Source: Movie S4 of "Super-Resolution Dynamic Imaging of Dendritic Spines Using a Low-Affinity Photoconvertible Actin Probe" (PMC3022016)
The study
The authors use live photoactivated localization microscopy (PALM) to follow the actin cytoskeleton of dendritic spines in cultured rat hippocampal neurons, at rest and during drug-induced activation of glutamate receptors.

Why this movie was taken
It is a close-up, cut from a larger field (Movie S3), of a spine of a mature living neuron (28 days in vitro) before and during bath application of 10 µM AMPA, a glutamate receptor agonist that then stays in the bath; the label "10 µM AMPA" marks the treatment. The neuron expresses ABP-tdEosFP, a photoconvertible probe that binds reversibly to F-actin. The image is built from positions of single bound probe molecules; brighter, whiter colours should mean more detections. Movie S3 uses a sliding window of 2000 camera frames of 25 ms (50 s) moved in 2.5 s steps; this detail presumably does too. The printed clock is too small to read. Field of view 8 µm × 5 µm; no scale bar is evident.

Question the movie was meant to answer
Does the distribution of actin in the spine, or the spine's shape, change when AMPA is added, and if so how and when?

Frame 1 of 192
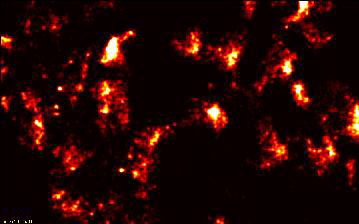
These are dendritic spines of a mature hippocampal neuron, the small protrusions that receive excitatory synapses and are shaped from within by F-actin. In other work, most spine actin turns over within about a minute: filaments grow at the barbed end, often near the membrane, and are cut and depolymerised deeper in the head, so a stable spine is a steady state. ABP-tdEosFP binds these filaments reversibly, so local detections report how much F-actin is there, and fresh probe can keep replacing bleached molecules. AMPA will open AMPA receptors and depolarise the cell, and the resulting calcium entry, partly through NMDA receptors and voltage-gated channels, could drive actin remodelling or loss.

No AMPA label is visible yet, so the neuron is probably at rest. Its F-actin is already very uneven, gathered into dense foci roughly half a micrometre across, the size of spine heads, with sparser patches between them. One dense focus tapers into a thin arm, and a faint trail links another to a neighbouring patch, perhaps through a spine neck. Inside several clusters, detections peak off-centre, suggesting local filament-rich domains. Without a membrane marker, I cannot say which clusters are separate spines and which are dendritic shaft, and dark areas may still hold cytoplasm poor in F-actin.

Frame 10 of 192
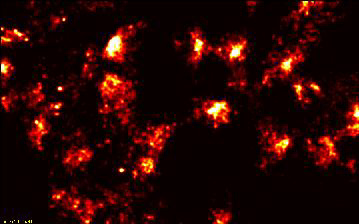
The resting spines keep their positions while the F-actin inside them is remodelled, as expected if filaments are continually built and dismantled. No AMPA label is visible yet, so this is probably baseline behaviour. The densest focus keeps its core but loses its lower tip, and its thin arm becomes sparser and more diffuse. Just below it, the spine or dendritic patch loses its two separate peaks and ends with a broader, more even network, richest at its upper end. Elsewhere, one focus gathers into a compact spot, the central one broadens, and an elongated one weakens as a small patch appears beside it.

Tiny isolated puncta, probably stuck probe, stay put, so drift does not explain these local, differently directed changes. Filament turnover or small movements of the head could. The sliding window blends about 50 s of detections, so changes look more gradual than they were, and the smallest patches may reflect few molecules.

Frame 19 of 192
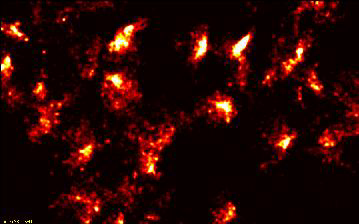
The resting spines keep reorganising their F-actin, and several now condense before any AMPA label appears. The rounded focus linked to its neighbour by a faint trail draws out into a dense slanted rod about 0.6 µm long, already clear halfway through, then gains a sparse tail as the trail fades. The neighbour at the other end of that trail also tightens into a dense core, and the network below the densest focus gathers a compact dense spot at its upper end. Others go the opposite way: the densest focus loses its single core as a second peak builds up along its arm, reversing the earlier thinning there, and the focus at the far right edge weakens.

These opposite changes fit local assembly and disassembly better than a cell-wide signal or drift. Filament growth at one side with loss at the other is probable, though the rod could also be a head tilting or stretching. Tightening is therefore something resting spines do on their own within tens of seconds. Two isolated puncta have vanished, so they were probably single long-bound or stuck probe molecules that bleached and left the averaging window, not lasting landmarks as I implied.

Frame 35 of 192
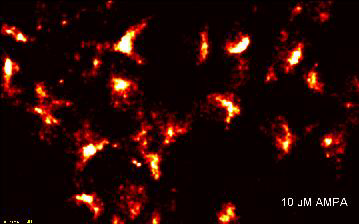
AMPA is now in the bath, and F-actin in many of these spines goes on drawing into tighter, sharper structures as the sparse network around them thins. This continues a tightening that several foci had already started at rest: the share of the field needed to hold half of the signal falls from about 9% before the label to 7% now. The densest focus fuses its two peaks into one core, keeps its arm and grows a spur on the other side. The spine or patch below it keeps a compact core but loses much of its lower network. A two-peaked focus farther right also becomes one, the slanted rod bends into a crescent, and the central focus becomes a hook.

Calcium-driven severing of the more dynamic peripheral filaments, or actomyosin contraction, could leave such cores. In other work, stimulating AMPA receptors blocks spine motility [PMC4300402], yet the F-actin here keeps reshaping. The response is mixed: one focus narrows and then dims, and another loses its compact peak.

An untreated neuron of similar age in Movie S1 tightens its foci by a similar amount in its first 100 s, so I would not credit the drug with this. The label first appeared at frame 21; depending on whether it marks the start or end of that averaging window, up to about 15 s of this window is still pre-AMPA.

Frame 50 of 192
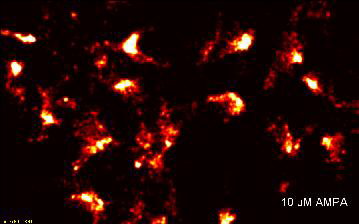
Under AMPA, the F-actin of several spines keeps collapsing into compact, rounder cores, while the total signal falls by about 7%, so sparse peripheral filaments are lost around the cores. The densest focus gradually loses its long arm but keeps its core. The patch just below sheds nearly all its lower network, the left-edge focus shrinks to a rounded spot, and the branched cluster beside it gathers first into a rod, then a spot. The crescent near the top fills into a blob and the hook thickens at its bend. Possibly calcium entry favours loss of peripheral filaments, or contraction, over new growth at the edge.

The response is not uniform. The densest focus's spur draws out into a thin tail, a narrow focus fades, and the dense core at lower left breaks into a beaded band as sparse F-actin spreads above it.

Several foci in the left half shift about 0.1–0.2 µm the same way while those at far right barely move, so local movement of the dendrite or culture may contribute. The averaging window is now entirely post-AMPA, but resting turnover cannot be excluded as the cause, since untreated spines also form compact cores.

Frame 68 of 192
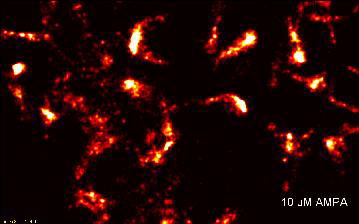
Several spines are redistributing F-actin into a dense head with a thin process. The blob near the top gradually draws out into a tapered club about 1 µm long. The hook concentrates F-actin at its far end and keeps a slender tail. At upper right, the focus that had fused into one core keeps that core and makes it denser, while the diffuse F-actin above it gathers into a beaded strand. The densest focus narrows into a rod and extends a second thin arm opposite its tail. Processes pointing in different directions argue against drift smearing. Heads on necks, or filopodia-like bundles, are plausible, but without a membrane marker these could be filament changes without a shape change.

Other sites lose F-actin: the beaded band and the cluster below it at lower left lose their dense peaks, and the top-left focus thins to a strand. Beside them, the sparse central network gathers into an arc, and sparse puncta begin to scatter between the foci, where little F-actin was detected before. Probably severing of loose filaments and bundling of survivors proceed together, though spine-specific turnover remains an alternative.

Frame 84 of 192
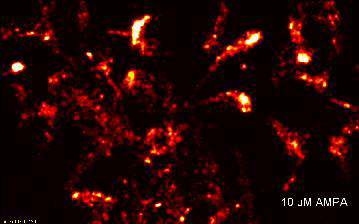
Under AMPA, F-actin is leaving many spine foci while sparse filaments spread between them. The region below the central network, probably dendrite shaft, was almost empty and now fills with scattered puncta and faint streaks, its signal rising by about a third. Severed filaments may disperse from spines, or new filaments may assemble in the shaft. In other work, strong NMDA receptor activation depolymerises spine F-actin and builds filaments in the dendrite within 5 min [PMC9558009]. Bleaching could lower detections, but would not explain local gains.

Spines differ. The left-edge focus stays compact, the upper-right spot rounds up as its link to the strand above thins, and the club and hook keep dense heads, the club with a longer tail. By contrast, the patch below the densest focus dims steadily, the spot beside the left-edge focus fades to a diffuse patch, and several foci at right spread out. The lower-left cluster thins into a beaded strip but keeps a peak at one end. The arc opens into a sparser ring about 0.8 µm across.

The densest focus keeps its rod but withdraws its lower arm while a thin process appears on its opposite side about halfway through, so such processes are still being remodelled. Probably only spines with a stable, crosslinked filament pool keep their cores, though resting turnover remains possible.

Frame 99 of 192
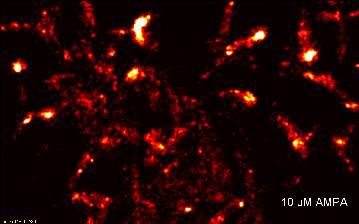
Under AMPA, spines can still rebuild dense F-actin, so the response is not a one-way loss, even as sparse F-actin goes on filling the dendrite between them. Scattered puncta below the central network merge into a faint, continuous mesh. The patch below the densest focus, which I described as dimming steadily, regains a compact core, and the diffuse patch at mid-left condenses into two bright spots from about halfway. At lower right, two spread-out foci regain sharper peaks. Local gains like these argue against bleaching alone and suggest that assembly or bundling continues while AMPA is present.

Meanwhile the hook steadily loses its dense head, so a bright core does not reliably mark a stable filament pool, as I proposed. The densest focus keeps its core but loses its lower process. The club's head rounds up while its tail thins and breaks around a second spot, perhaps as filaments along a neck are severed. The central ring collapses into a V-shaped network.

Several foci at right shift about 0.1 µm together while the left-edge focus stays put, probably local tissue movement rather than actin flow.

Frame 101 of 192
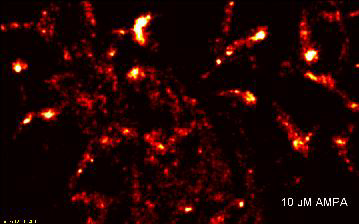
The spines hold their F-actin layout over this short step: the densest focus, the left-edge spot, the club and the rebuilt core below the densest focus all keep their position and shape. If each frame advances the window by 2.5 s, about 90% of the detections are shared, so this shows persistence over seconds but cannot rule out faster filament exchange inside the cores.

The sparse F-actin changes slightly more. A sharp punctum builds up in the club's thin tail, and a smaller one appears on a side arm of the branched focus at right. Such point-like gains are probably one or a few probe molecules binding repeatedly or staying bound, rather than new filament bundles, so I would not read the first as the tail regrowing. Just left of the V-shaped network a small peak strengthens, while a patch below the V and the lower-left band lose theirs, consistent with continuing local turnover or sparse sampling rather than a new phase of the AMPA response.

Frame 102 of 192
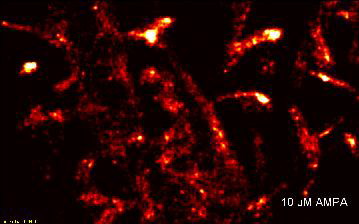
The neuron's F-actin is seen after a jump of 50 s instead of the usual 2.5 s, according to the movie's own camera-frame counter, so this averaging window shares no detections with the previous one. That step is enough to explain why nearly every structure differs: these foci change about as much over 50 s elsewhere in the record. The counter would not show a pause in recording. The foci also shift together by about 0.3 µm to the right. Distant dendrite in the wider Movie S3 moves about half as far, so this is probably part sample drift and part local movement, and I compare shapes, not positions.

Shaft F-actin has become more prominent. A beaded band more than 2 µm long now runs beside the central network, perhaps filaments along a dendrite edge, where only a faint haze was detected before.

Some spines keep a dense core: the left-edge spot remains compact, the densest focus holds a round core but now has two arms, and the club keeps its head with a fuller tail. The hook has regained a dense head on a slender, neck-like process, so its earlier loss was reversible. Others have lost theirs: the rebuilt core below the densest focus, the upper-right spot and the mid-left pair are now diffuse. Mixed gains and losses suggest continuing turnover and bundling, but their order within the gap is hidden.

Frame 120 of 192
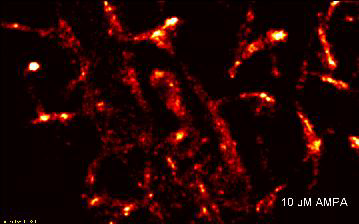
Under continued AMPA, spine F-actin keeps shifting between compact and loose states, and neighbouring sites move in opposite directions. The densest focus progressively loses its round core, leaving a sparser triangle, while the tip of its upper arm stays dense. The hook's head dims as well. Before that, its slender process visibly joins the beaded band, supporting a spine on a neck emerging from a dendrite edge; by the end F-actin at that junction is faint, probably through filament loss, though the neck itself may remain.

Elsewhere filaments gather: the diffuse mid-left pair again forms two dense spots joined by a thin strand, a compact focus builds within the central network, and the branched focus concentrates at its node as its side arm disappears. The left-edge spot stays dense and rounds up, perhaps a crosslinked pool.

The band loses its beads and becomes more even. A shared rightward shift of about 0.1 µm suggests sample drift, but cannot explain these opposite changes. Local turnover and bundling still fit best; AMPA's specific contribution remains uncertain.

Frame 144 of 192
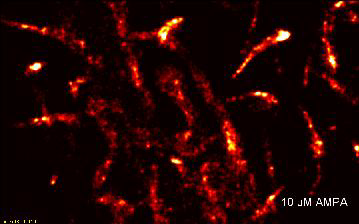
F-actin under AMPA is now aligning into narrow strands at several sites, so the drug is not simply breaking the network down. The club keeps its dense head while its broad, patchy lower part steadily narrows into a smooth taper about 1.5 µm long. Such a taper could be filaments bundling along a spine neck or filopodium, or the process itself thinning. A thick central patch thins into a strand that nearly reaches the compact focus below, which fades. The densest focus rebuilds a core at its base, so its earlier loss was reversible.

The band beside the dendrite concentrates F-actin in its lower half while its upper half thins, perhaps local assembly or filament rearrangement. The hook's link to the band nearly vanishes, then partly returns, supporting a persistent neck.

The left-edge spot stays dense but elongates, whereas the mid-left pair loses one peak. At 2.5 s per frame, the first and last windows share no detections, so the surviving cores outlast a single averaging window, probably with filaments still exchanging inside.

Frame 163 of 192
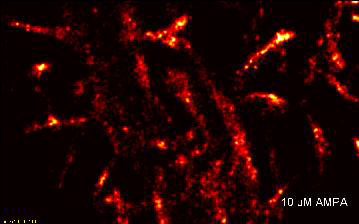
Late in AMPA, the spines that kept the densest F-actin are loosening together, unlike the opposing changes seen earlier. The densest focus gradually loses its core and opens into a three-armed network. The club's head dims while its tail, a smooth taper at first, breaks into puncta and shortens at its far end. Even the left-edge spot becomes weaker and patchier, so its pool is not as fixed as I suggested. Disassembly or unbundling could explain this, but so could fewer available probe molecules: distant parts of the dendrite in the wider Movie S3 lose a similar small share of signal over the same interval, and isolated puncta in the club's tail are what sparse sampling would give.

Local gains show that the signal is still being redistributed. The dendrite-edge band loses its dense middle as F-actin spreads into a longer, more even strip, the central compact focus fades while another builds nearby, and the mid-left structure gathers at one node on a thin strand. The hook keeps its shape, but its link to the band fades again. A shared rightward shift of about 0.1 µm is probably sample drift.

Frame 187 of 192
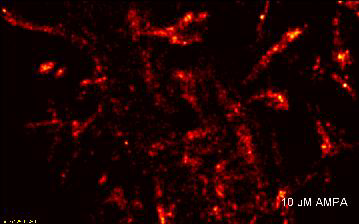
The dendrite shaft is losing detectable F-actin, while several spine-like processes keep or rebuild theirs. The band along the dendrite edge holds until late in the interval, then its upper half breaks up, and the neighbouring central strands fade with it. In the wider Movie S3, this part of the dendrite loses about 30% of its signal while the far end loses none, so uniform bleaching of the probe is not enough. Disassembly or dispersal of filaments is possible, but uneven probe activation, or this region slipping out of focus, would also make strands dimmer and hazier.

The hook's head fills out from a thin crest into a blunt wedge about 0.5 µm across, and its neck-like link to the band returns, probably as filaments assemble or spread inside a lasting spine. The club's tail becomes continuous again, so its earlier fragmentation was probably sparse sampling or reversible, not lasting severing. The top-left process sharpens early into a curved strand. It runs past the edge of this field, where its end was already visible in Movie S3, so its new reach here reflects bending or F-actin filling in along it, not clear outward growth.

Elsewhere, the three-armed network dims and forks, the mid-left node disperses into thin strands, and the left-edge spot, dense until late, weakens and gains a small satellite.

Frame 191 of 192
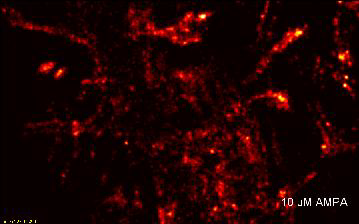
The spines end the record still shifting F-actin between sites under AMPA, with no sign of settling. The top-left process dims along its outer stretch in this field while the part nearer the dendrite becomes clearer. In Movie S3 a punctum still marks its end beyond the field, so this is F-actin lost, or less often sampled, along a lasting process rather than retraction. The hook's head narrows from a wedge toward a crest as its signal rises slightly, so its F-actin is concentrating, and its neck-like link persists. The club keeps a dense head as its tail breaks up again, which fits sparse sampling or reversible filament loss.

Two sites gain: the left-edge spot's satellite strengthens into a small elongated focus as the spot itself dims slightly, and the three-armed network builds a sharp peak at the end of its upper arm late on. In the dendrite, the edge band and central strands become more diffuse, with a few new puncta that are probably single probe molecules. Over roughly 10 s most detections are shared, so these changes partly reflect older detections leaving the average.

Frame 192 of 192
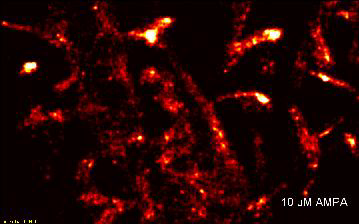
This frame does not show the spines' next 2.5 s. It is an exact copy of frame 102, the first frame after the jump in the record, and its camera-frame counter returns to the same value. The compact left-edge spot without its satellite, the round core with two arms, the dense-headed club, the hook on a slender neck and the beaded dendrite-edge band therefore belong to an earlier moment under AMPA. The apparent return of dense cores and the backward shift of about 0.5 µm are not biology: the neuron shows no recovery, late surge of actin assembly or sudden movement.

The last real state is the preceding frame. There, spine-like structures persist with F-actin still moving between sites, their cores are weaker than before AMPA, and a larger share of the detected F-actin lies between the foci. Individual spines never responded in one uniform way, but the field as a whole moved from dense foci toward a dimmer, more spread-out distribution.

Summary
Dendritic spines are shaped from within by F-actin, much of which turns over within about a minute [PMC4122166]. ABP-tdEosFP binds these filaments reversibly, so detections map F-actin, averaged over 50 s. The camera-frame counter, readable in the parent Movie S3, gives 2.5 s per frame.

Before AMPA (frames 1–20, 50 s) foci kept their places while changing shape, and several were already tightening. The label appears at frame 21. By frame 50 (about 2 min into the record) several foci were compact, while others broke up or sprouted tails. From about frame 70, sparse F-actin spread through the previously empty central region, probably dendrite shaft. At frame 102 (5 min) the counter skips 50 s, and a beaded band lies along a dendrite edge. Until frame 191 (nearly 8 min after the label) cores dissolved, some re-formed, strands aligned, then the shaft band faded. Frame 192 is an exact copy of frame 102, not a recovery.

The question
Yes for distribution. Individual foci gain and lose F-actin in either direction, but the field as a whole shifts from dense foci to sparser F-actin between them. The share of signal lying outside the original foci rises from 18% at frame 20 to 34% at frame 101 and about 50% by frame 191. It climbs gradually, most clearly from 2 min after the label. The early tightening (frame 35) is not a drug effect on this evidence, because it began before the label and also occurs in the untreated neuron of Movie S1.

Movie S1 is a useful but imperfect comparison: over 12 min its share outside foci rises only from 17% to 26%, and most foci stay compact. It is another neuron, drift-corrected, and there is no vehicle control on this cell, so AMPA is the probable cause rather than a proven one. Movement of foci also inflates the share here. Spine shape may have changed, as the club and hook suggest, but without a membrane marker this could be filament redistribution alone.

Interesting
First, F-actin appears in the dendrite as spine foci weaken. In other work, NMDA depolymerises spine F-actin and builds shaft filaments within 5 min [PMC9558009], and strong excitation replaces spine clusters with linear staining along the dendrite [PMC3899004]. AMPA could act similarly through depolarisation and calcium entry. Confidence is moderate; focus or uneven probe activation could contribute. Test with a membrane marker, axial tracking, vehicle controls and NMDA receptor or calcium channel block.

Second, the hook's head loses and regains dense F-actin (weak at frame 99, strong at 102, weak by 120, wider by 187), while its neck-like link fades and returns. A lasting spine may cycle its filament content without retracting. I am fairly sure of the signal changes, less of the spine identity. Test with membrane imaging and actin photobleaching.

Third, the left-edge core remains compact from about frame 50 to 150 while neighbours disperse, then weakens. It may hold a crosslinked, slowly exchanging pool; confidence is low. Test with single-molecule dwell times, a postsynaptic marker, and CaMKII or cofilin perturbation.

